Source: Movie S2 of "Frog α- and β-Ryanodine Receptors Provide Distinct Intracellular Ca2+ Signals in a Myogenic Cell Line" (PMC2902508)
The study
The authors use viral (HSV-1) transduction to express the bullfrog ryanodine receptor isoforms α-RyR and β-RyR, alone or together, in 1B5 cells, a mouse-derived myogenic line lacking ryanodine receptors. They image intracellular calcium to compare how the isoforms release it from the sarcoplasmic reticulum.

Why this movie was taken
It belongs to the part on where and when calcium changes within cells. Differentiated 1B5 myotubes transduced with α-RyR, about 24 h after infection, are loaded with the calcium dye fluo-4 (brighter when calcium rises). They are perfused with 80 mM potassium solution, used to depolarise the membrane; calcium is omitted from the bath before and during stimulation to prevent influx. Single greyscale panel, widefield fluorescence with a 10× objective and CCD camera, at room temperature. Images were captured every 300 ms; playback is 5 times real time, and some of the file's frames are repeats. No clock or scale bar is evident, and the moment of potassium application is not stated.

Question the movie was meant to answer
Does the calcium signal in these myotubes change when high potassium is applied, and if so, how is any change distributed in space and time within each cell?

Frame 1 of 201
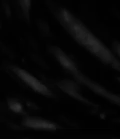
These myotubes are being tested for the link between membrane voltage and calcium release. In skeletal muscle generally, depolarisation moves the voltage-sensing dihydropyridine receptor (DHPR) in the surface membrane. The DHPR opens the ryanodine receptor facing it in the sarcoplasmic reticulum (SR), probably by direct mechanical contact, and stored calcium floods the cytosol until SERCA pumps return it. 1B5 cells lack ryanodine receptors, so the frog α-RyR, a relative of mammalian RyR1, has to supply the release channel here. High potassium will depolarise the membrane, and with calcium left out of the bath, any sizeable rise should come mainly from internal stores.

The cells now appear to be at rest, with cytosolic calcium low: fluo-4 is dim in every myotube, and no cell shows a bright focus or a sharp front that would suggest local release or a wave. The elongated, roughly aligned shapes fit differentiated myotubes, while the few small rounded bodies are probably unfused or unhealthy cells. Modest differences in brightness between and along cells probably reflect thickness and dye loading, since widefield fluo-4 is not ratiometric. One frame cannot show which cells express α-RyR; only their responses can suggest that.

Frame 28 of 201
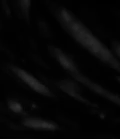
The myotubes stay at rest, with no sustained fluo-4 rise, travelling front or shape change suggesting contraction in any of them. A steady baseline means that calcium leaking into the cytosol is balanced by removal, probably mostly SERCA pumping it back into the SR, with other extrusion also helping. If these cells express α-RyR, the channels are staying mostly closed and are not driving spontaneous cell-wide release. Brief sparks could still be missed at 10× and 300 ms per image.

The one visible difference is a faint speck beside the rounded cell, which flickers and shifts slightly. It is probably a loose body or cell fragment moving in the perfusion; a tiny local calcium event in a dim cell is possible but less likely, because the spot changes position and nothing spreads from it. The quiet myotubes probably mean that high potassium has not yet reached them, though the timing is not marked.

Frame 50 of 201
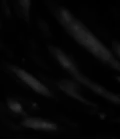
The myotubes are still at rest: fluo-4 stays close to its earlier level in every cell, with no rise, spreading front or shortening. Calcium leak and removal therefore remain balanced, and nothing yet suggests that α-RyR channels are opening together. The slight differences in texture along the myotubes are too small to read as local release.

The speck beside the rounded cell keeps shifting back and forth without spreading or setting off its neighbours, which further favours a loose, dye-containing fragment over a calcium event. The continued quiet gives a longer baseline for judging any later response. It probably means that depolarising potassium has not yet reached these cells, but silence alone cannot separate that from cells that lack α-RyR or have failed to couple it to the voltage sensor.

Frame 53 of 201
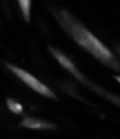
The myotubes now release calcium together, which probably marks the arrival of high potassium. After the quiet baseline, fluo-4 rises abruptly in several separate cells at once and is still climbing. The spindle-shaped myotube brightens along its whole length with no travelling front, as expected if depolarisation reaches DHPRs all over the surface and they open α-RyR at many sites nearly together. A wave passed from channel to channel by calcium would more likely leave part of the cell dim, though a very fast one could be missed at 300 ms.

Release is less even elsewhere: the largest myotube rises mostly in its mid-to-lower portion, and the long, thin one mostly in its broad part, perhaps because α-RyR or SR is patchy. The faint cell between them stays dim, arguing against an illumination change and perhaps reflecting no α-RyR. The rounded cell responds strongly, with a focus at one end, so my earlier "unhealthy" label looks doubtful.

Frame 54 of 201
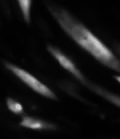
The myotubes are still releasing calcium faster than SERCA and other routes can remove it, but they are at different stages. The largest myotube now shows the steepest rise across its mid-to-lower portion. The broad part of the long, thin myotube and the small cell beside the rounded one are close behind. The spindle gains less in absolute terms, but its rise above rest still grows by nearly half, so release there is strong and not yet balanced by removal. The spindle and rounded cell had a lead of roughly one image, about 0.3 s, probably because high potassium reached or depolarised them slightly earlier.

In the largest myotube, the border between strong and weak response barely moves, and the upper part rises only modestly. Calcium is therefore building up where it began rather than sweeping along the cell, which fits voltage-driven opening of local α-RyR better than a self-propagating wave. The weak end probably has fewer coupled channels or less filled SR. The far end of the long, thin myotube brightens too, while the narrow stretch leading to it stays dim, so nothing appears to travel between them. The faint cell remains unresponsive.

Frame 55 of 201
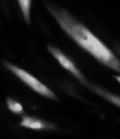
Calcium release still outpaces removal in the largest myotube, where the active mid-to-lower region fills in across the cell's width. Fluo-4 was strongest along one flank and now reaches the other, while the upper boundary stays beside the same small dark spot, probably a vacuole or other dye-poor structure. The upper part rises too, but remains much dimmer. Continued release at many sites, with calcium diffusing between them, explains this better than a wave running lengthwise. The evenly bright core probably reflects clipping, so its true peak and finer gradients are hidden.

The long, thin myotube gains calcium at two places, its broad part and its far end, by similar amounts, while the narrow stretch between them stays weak. That fits release at separate sites, or two cells lying end to end, rather than a wave passing along it. The spindle still rises, so neither shows net recovery. The two small cells brighten around their foci, which now look broader; these could be nuclei or thick regions rather than release sites. The faint cell stays unresponsive, and no myotube clearly shortens despite the raised calcium, perhaps because its contractile apparatus is immature.

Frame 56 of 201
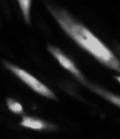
The largest myotube is still gaining calcium faster than SERCA and other routes remove it, and its active region has now filled in. The weaker flank has caught up, so fluo-4 is nearly uniform from side to side. This fits continued α-RyR release plus sideways diffusion, although clipping makes the plateau look flatter than the calcium probably is.

The segment just beyond the dark spot also brightens, but within an outline already faintly visible, and the far upper end stays much dimmer. That still argues against a long-range wave, though diffusion or short-range calcium-induced release could be helping locally. A rounded area beside the dark spot lags behind the cytosol around it, as a nucleus would if calcium had to enter through its pores. Because both ends of the bright region keep nearly fixed edges, cell thickness may set part of this pattern, not only patchy α-RyR or SR.

The small cell beside the rounded one is now bright through most of its body, so its earlier focus had only a short head start; the body ends abruptly at a still-dim tail. The spindle and the broad part of the long, thin myotube edge up only slightly, perhaps approaching balance, while the thin myotube's far end keeps climbing. The faint cell stays unresponsive.

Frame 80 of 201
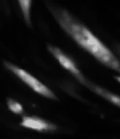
Calcium removal overtakes release in almost every cell. Fluo-4 peaks near frames 58–63, about 2–3 s after it began to rise, then falls far more slowly than it rose. The largest myotube's unclipped upper part is already falling while its core still looks like a plateau, so clipping hides the core's real turning point. α-RyR release is probably waning through DHPR inactivation or partial SR depletion while SERCA refills the store. The core's edges and lower end drop out of clipping first, as thinner regions would, so this need not be a recovery wave.

Rounded patches emerge in fixed places as the plateau fades, including the area by the dark spot that had lagged and filled in by frame 60. They are probably myonuclei: in cardiomyocytes loaded with fluo-4, nuclear calcium both rises and falls more slowly than cytosolic calcium [PMC4405540]. Several were also brighter than their surroundings at rest, so dye or thickness adds to the contrast.

The spindle, rounded and long, thin cells decline modestly. In the small cell the clipped area shrinks by about a third, so recovery has started there too, but late. Its dim tail brightens gradually until about frame 76, nearer parts ahead of farther ones. Calcium is probably diffusing into a tail with few release sites; local blur could contribute.

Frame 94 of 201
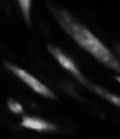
Calcium removal keeps outpacing release in every responder, and recovery in the small cell that lagged behind is now plain. In the largest myotube, fluo-4 falls along the whole active region with no clearing front, fastest early in this interval and then more gently. That fits SERCA refilling the SR throughout the cell, with removal slowing as calcium drops, while α-RyR release has probably waned. The active region loses proportionally more signal than the weak upper part, so the two ends become more alike. Thickness alone would not do this, which supports a truly larger calcium rise there.

The presumed myonuclei fade in place roughly in step with the cytosol, so any delay through nuclear pores seems small. In the late-recovering cell, the clipped core shrinks from its edges, probably as thinner parts drop out of clipping first, and its tail now dims as well. The rounded cell and spindle lose about a fifth of their peak rise in this interval, and the long, thin myotube somewhat less, especially in its broad part. By the end, about 40% of the rise remains in the largest myotube's active region, against roughly 65% in the spindle and 75% in that broad part. These differences suggest that persistent release or pump strength varies from cell to cell.

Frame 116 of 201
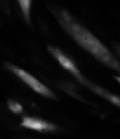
Calcium removal still exceeds release, and recovery in the largest myotube is slowing, though it is not yet at rest. Fluo-4 falls most in the first half of this interval and then declines more gently, as expected when SERCA has less cytosolic calcium to pump and α-RyR release has largely waned. The once-bright region fades throughout, with no clearing front. It remains about twice its resting brightness and about twice as bright as the weak upper part, but that contrast has shrunk from nearly threefold. This strengthens the case that their earlier contrast came mainly from unequal calcium rises. The presumed myonuclei remain only modestly brighter than the cytosol.

The late-recovering small cell now clearly declines, its clipped core reduced to a small spot, while the spindle and rounded cell dim gradually. The long, thin myotube also declines, losing about as large a share of its rise as the small cell. These cells still hold more of their response than the largest one, probably because of continuing release or weaker pumping, although near-saturated dye could hide some recovery. No cell shows a second release.

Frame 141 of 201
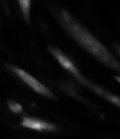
Calcium removal continues to exceed release in every responding cell, but the fast phase of recovery is over. The spindle, the rounded cell, the late-recovering small cell and the long, thin myotube dim gradually throughout this interval, each along its whole length with no clearing front. The small cell's clipped core shrinks to a point and then disappears, so its peak is finally readable, though it remains the brightest cell. SERCA is probably refilling the SR against a continuing leak or slow release through α-RyR.

The largest myotube halves what was left of its rise, from about 18% to 9% of the peak, yet still sits above rest. The slower cells keep far more: roughly 30% in the spindle, 45% in the broad part of the long, thin myotube and just over half in the small cell. Because the decline is shared by all responders, some bleaching or dye loss could contribute, but it would not by itself explain such different remainders. The faint cell stays dim, and no cell releases again, so I see no oscillation or regenerative wave.

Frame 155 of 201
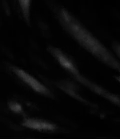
Calcium removal speeds up in all the responding cells, as if something had been sustaining release and has now stopped. The late-recovering small cell changes most: its fall becomes several times steeper from about frame 143, is fastest near frame 147, and leaves it about as dim and even as the spindle. The spindle, rounded cell and long, thin myotube also fall about four times faster than before, at nearly the same time and along their whole lengths. The largest myotube, with least left to lose, falls about twice as fast and returns to its resting level.

A shared change of pace across separate cells suggests a common cause, probably potassium washout. Repolarisation would reset the DHPRs and close α-RyR, leaving SERCA to clear calcium unopposed. Fluo-4 coming out of near-saturation could also steepen the fall, but need not do so in all cells together.

Bleaching now looks unlikely as the main cause, because it should not accelerate and the faint cell dims only slightly. The slow phase I attributed to a leak or slow release may instead have been maintained, voltage-driven release.

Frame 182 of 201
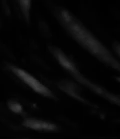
Calcium removal still slightly exceeds release in some responders, but the spindle breaks from the pattern. The late-recovering small cell and the broad part of the long, thin myotube keep dimming gently, the rounded cell holds just above rest, and the largest myotube stays settled, slightly below its starting brightness. That small deficit may be bleaching or dye loss, which would make the other cells' true levels slightly higher than they look.

In the spindle, fluo-4 instead rises from about frame 158, fastest until about frame 172 and then more slowly, along its whole length and into its tapering ends, without a focus or front. This could be a weak renewed release from a partly refilled SR, or calcium entry if the washout solution contains calcium. The gain is about 6% of the first response, and a focus shift in this one cell could contribute, but its neighbours stay flat or fall, so lamp brightness does not explain it.

Washout remains plausible, but the spindle's departure means a common repolarisation cannot explain every cell. The faint cell stays unresponsive, and the drifting speck still behaves like loose material.

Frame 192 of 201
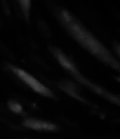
Calcium release and removal are now nearly balanced in all the responding myotubes. Fluo-4 barely changes in the largest myotube, the long, thin one or the formerly late-recovering small cell, and any further dimming there is close to frame-to-frame flicker. This fits SERCA pumping slowing toward the rate of SR leak as cytosolic calcium falls, with α-RyR mostly closed.

The spindle holds its slightly raised level along its length, neither building into a second release nor clearing. A regenerative event would be expected to grow or spread, so my suggestion of weak renewed release now looks less likely. A small shift in the leak–pump balance, slow calcium entry, or a change in the cell's shape or focus could each explain a held level, and this movie cannot separate them. The faint cell remains unresponsive, and no new focus or front appears in any cell.

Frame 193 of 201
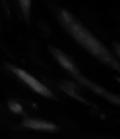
The myotubes stay near their calcium balance, with SR leak and SERCA pumping roughly matched: fluo-4 does not measurably rise or fall in any responding cell across this single step. The spindle keeps its slightly raised level, and no focus, front or shortening appears, so nothing suggests that α-RyR channels are reopening together. At the onset of the potassium response, by contrast, one step was enough for an obvious rise, so a comparable second release would show here.

Fine mottling shifts in several cells at once, including the rounded cell, without a change in their overall signal; that is probably image encoding rather than local calcium release. The faint cell still gives no response.

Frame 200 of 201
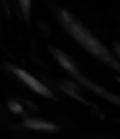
The myotubes end the movie near calcium balance, with SR leak and SERCA uptake roughly matched. Fluo-4 stays level in every responding cell, including the spindle, which holds its slightly raised signal. No cell starts a second release, so α-RyR channels are probably mostly closed.

The one clear change lies outside the myotubes: the speck beside the rounded cell fades late in the interval into a faint smear while its neighbours stay steady. It has probably drifted or moved out of focus, which supports loose material over a calcium event.

Across the movie, the cells gave one response: a fast rise over much of each responder without a clear travelling wave, then a slower recovery timed differently from cell to cell. That fits depolarisation opening α-RyR at many sites, with patchy strength in the largest myotube. Without cells lacking the receptor for comparison, this movie alone cannot prove that α-RyR was the source.

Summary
These myotubes are built to turn membrane voltage into calcium release: DHPRs sense depolarisation and open α-RyR in the SR, and SERCA then refills the store. Exact times are uncertain because some frames may be repeats. At 300 ms per image, frame 53 falls at most about 16 s in and the whole movie lasts at most about 60 s.

Fluo-4 stayed low through frame 51. Calcium then rose in several separate myotubes within about two images of each other, and most peaked near frames 58–63. Removal overtook release soon after, in the largest myotube's unclipped parts by about frame 60, and last in the clipped small cell beside the rounded one. By frame 94, about 40% of the rise remained in the largest myotube's active region, but 65–85% in the spindle, the broad part of the long, thin myotube and the small cell. Recovery then quickened in every responder from about frame 143, and the largest reached rest by frame 155, possibly through potassium washout. The spindle rose again weakly from about frame 158, by roughly 6–8% of its first response, and stayed raised. I saw no second full response and no clear shortening.

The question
The movie answers most of this. Calcium rises clearly, in one large transient, although linking it to potassium is an inference because the application is unmarked. Within cells, the rise is broad and has no clear travelling front: the spindle brightens along its length within less than one image, while the largest myotube rises mainly in its mid-to-lower part, with a nearly fixed border (frames 53–56). The long, thin myotube rises at its broad part and far end, with a dim stretch between. Decline is also cell-wide but differs between cells.

A very fast wave could be missed at 300 ms, and clipping hides peaks. Spread from one segment to the next can be seen even at 900 ms in the same paper's caffeine movie of β-RyR myotubes, so a slow wave would have shown here. The paper's caffeine movie of α-RyR myotubes shows what appears to be this same field. There, the cells that respond here respond again and the faint cell does not, as expected if the faint cell lacks working release channels or a filled SR. That supports store release through α-RyR, but without receptor block or known uninfected cells it is not proof.

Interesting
1. Rounded patches in the largest myotube, the spindle and the far part of the long, thin myotube lag their surroundings by up to about 0.2 s on the rise (frames 53–56), then stand out during decay. They may be myonuclei: in cardiomyocytes loaded with fluo-4, nuclear calcium is slower than cytosolic in both directions [PMC4405540]. Several are brighter even at rest, so dye or thickness contributes. Moderate confidence. Test with a nuclear stain, confocal imaging and a nucleus-targeted calcium sensor.

2. The largest myotube's upper part responds weakly beside a stable border, and it is also the weaker part in the caffeine movie. Caffeine opens the receptor without the DHPR, so a local shortage of α-RyR or of SR calcium explains this better than missing voltage sensors alone. By contrast, the far end of the long, thin myotube responds strongly here but only weakly to caffeine, perhaps because its store or exposure differed. Moderate confidence in unequal calcium rises, low in the cause. Test with ratiometric imaging, then immunostaining of the same cell and local caffeine.

3. The quickened decline is shared by cells that still held very different amounts of calcium, which suggests that depolarisation had been sustaining release. The faint cell brightens only slightly during the response and fades with its neighbours; nearby gaps between cells do much the same, so this is probably their stray light rather than calcium. Moderate confidence. Test with marked solution changes, raw intensities and a calcium-insensitive dye.

